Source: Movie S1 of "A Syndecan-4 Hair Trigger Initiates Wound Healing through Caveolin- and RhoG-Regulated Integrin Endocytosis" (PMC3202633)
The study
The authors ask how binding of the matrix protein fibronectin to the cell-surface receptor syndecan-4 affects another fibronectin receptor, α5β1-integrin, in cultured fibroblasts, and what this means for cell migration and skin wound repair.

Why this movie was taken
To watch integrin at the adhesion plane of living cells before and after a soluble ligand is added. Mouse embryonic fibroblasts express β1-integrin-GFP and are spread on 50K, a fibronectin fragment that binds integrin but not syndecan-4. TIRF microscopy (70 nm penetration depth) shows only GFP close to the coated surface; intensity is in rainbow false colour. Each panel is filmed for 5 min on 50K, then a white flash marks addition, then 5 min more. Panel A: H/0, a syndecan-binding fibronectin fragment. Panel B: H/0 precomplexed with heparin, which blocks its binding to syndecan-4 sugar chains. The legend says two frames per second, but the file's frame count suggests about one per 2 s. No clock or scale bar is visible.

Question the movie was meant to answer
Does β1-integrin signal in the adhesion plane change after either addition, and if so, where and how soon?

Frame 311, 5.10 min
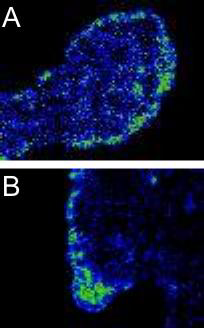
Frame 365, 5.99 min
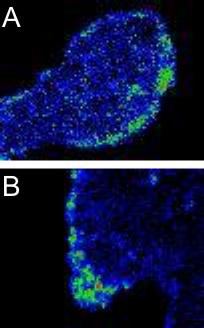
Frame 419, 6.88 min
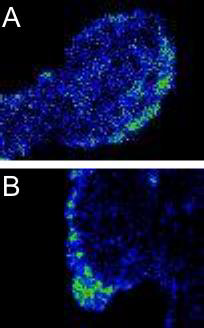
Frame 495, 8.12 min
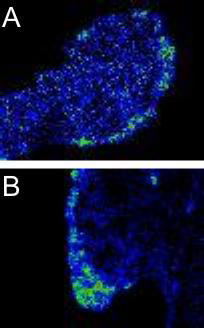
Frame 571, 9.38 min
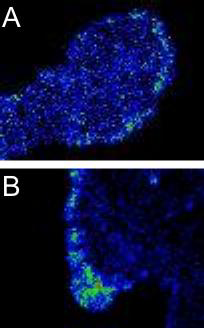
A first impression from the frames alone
Adhesion sites in one cell lose integrin in sequence, not together. Seen: the neck patch is already weaker when filming resumes, the lower distal rim and lower rim fall from about 7.4 min, and the upper distal rim and ventral cluster fall at about 8.75 to 9.1 min. Soluble ligand should reach all exposed membrane within seconds, so onsets spread over almost four minutes suggest a site-specific threshold such as adhesion age, tension or syndecan-4 density, or a signal that spreads through the cell. This ordering is inference from one cell, and the neck step coincides with the recording break.

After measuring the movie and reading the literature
Apparent adhesion-loss order mixed with imaging jumps
All eight adhesion regions measured in one treated cell dim after the ligand is added, at unequal rates, but the reported site-by-site order cannot be trusted because its early and middle steps fall on a filming break and a sudden jump in image sharpness, and the same fits spread about as widely without active ligand.

The tests needed to prove an order of onsets could not be completed: the movie has no focus record, the order could not be tested in a second H/0-treated cell, and my check of outline sharpness was inconclusive. What follows rests on one cell and eight sites.

H/0 was added to a fibroblast held by small integrin clusters. The first reader saw the neck dim first, the lower distal rim at about 7.4 min and the upper distal rim near 9 min. The raw traces do fall in about that way.

Two of those steps fall on imaging events. The neck step spans the recording break, when the picture shifts by about 3 pixels and the heparin control also darkens. The interior near the neck falls 35% while the interior under the upper distal rim rises 17%, the same gradient as the rim. The lower distal step falls on a jump in sharpness between frames 457 and 459, clear in three of eight sites and strongest at the pole, -40%. I infer a refocus. A similar sharpness jump occurs in Movie S2 panel C before any ligand.

After the jump eight of eight sites fall 26-48% and the interior 6-14%. Fitted onsets spread over 72 frames, against 54 and 110 before ligand and 62-82 in the heparin panel. So the spread is no evidence of a ligand-driven sequence.

Several results go the other way. After the jump 15 of 28 site pairs have separated onset intervals, against 4 and 0 before ligand. Inside the blurred stretch, pole and lower distal rim hardly change (-3, -7%) while five other sites fall 27-38%; later the distal sites fall fastest. Interior and rim fluctuations are not shared. Unequal rates are therefore likely. But upper distal, said to be last, already falls 29% in the blurred stretch, which does not fit a simple neck-to-pole wave. Some loss is not ligand-specific: sites lost 5-45% in the first 149 frames, and heparin-panel edges fall 12-37% late.

Movie S2 panel A, the only other H/0-responding panel, shows one corner, so the order cannot be tested there. Its step frames differ but straddle another sharpness jump.

The paper reports pooled loss, 20 adhesions per cell in nine cells, with no onset order in the text, figures and supplement I looked at. Adhesion-to-adhesion variation in disassembly is known, without an obvious effect of position (PMC3136503).

Conclusion: the stated order is mainly an imaging artefact (about 0.7) over the published loss. A delayed distal loss is possible but unproved (0.12), and its cause is untested.

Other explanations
1. Real site-specific onset, distal sites last. For: distal pole and lower distal change by -3 and -7% in 311-457 while upper rim, lower rim, neck sites and upper distal fall 27-38%, then fall fastest after frame 461; 15 of 28 pairs separated. Against: the hold sits inside the blur, where defocus can hide or offset loss; onset spread matches no-ligand windows; upper distal falls early (-29%), against a simple neck-to-pole wave; one cell. About 0.12.
2. Proximal membrane lifts or the cell retracts. For: neck interior and rim drop together; area 18,107 to 17,299 px. Against: it falls inside the break, so tilt or focus fits as well. About 0.1 as the main account, 0.3 as a contributor to the neck step.
3. Ordinary turnover or bleaching at unequal rates. For: 5-45% loss over frames 1-149 and 12-37% at heparin-panel edges late. Against: panel A was nearly steady in 151-299 (mean +1%) and its late mean loss (-38%) exceeds the heparin panel's (-21%). About 0.08.

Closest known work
PMC3202633 (opened, source): same integrin loss from adhesions after H/0; pooled, no order. Nearest for the idea: PMC3136503 (opened, passages): TIRF of paxillin in 21 NIH 3T3 cells; individual disassembly rates vary, with no obvious effect of location; no stimulus, other marker. PMC6435757 (opened, passages): RhoG loss slows microtubule-driven adhesion disassembly; counts after nocodazole washout, not site onsets. PMC3605578 (opened, passages): syndecan-4 phosphorylation controls integrin recycling; no order after ligand. PMC5092051 (seen in search only): front and rear adhesions turn over differently in epithelial cells. Left as new: only an unproved rate difference between sites of one H/0-treated cell.

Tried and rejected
Angular rim kymograph: showed the order but also a boundary near frame 460. Blur matching: defocus explains much, not all. Outline sharpness by sector: inconclusive, does not confirm refocus. Change points over 311-609: pole pinned to the jump. Change points in separate windows with placebo windows: spread like no-ligand windows, but more separated pairs after the jump; step fits on trends place onsets poorly, so no onset times are claimed. An earlier draft of mine said most traces share the same bumps and that mmc3 lacks the order; neither survives. Literature: nothing found in 8 searches on ordered adhesion loss after syndecan-4 ligand. No repeated frames except the flash, 303-309.

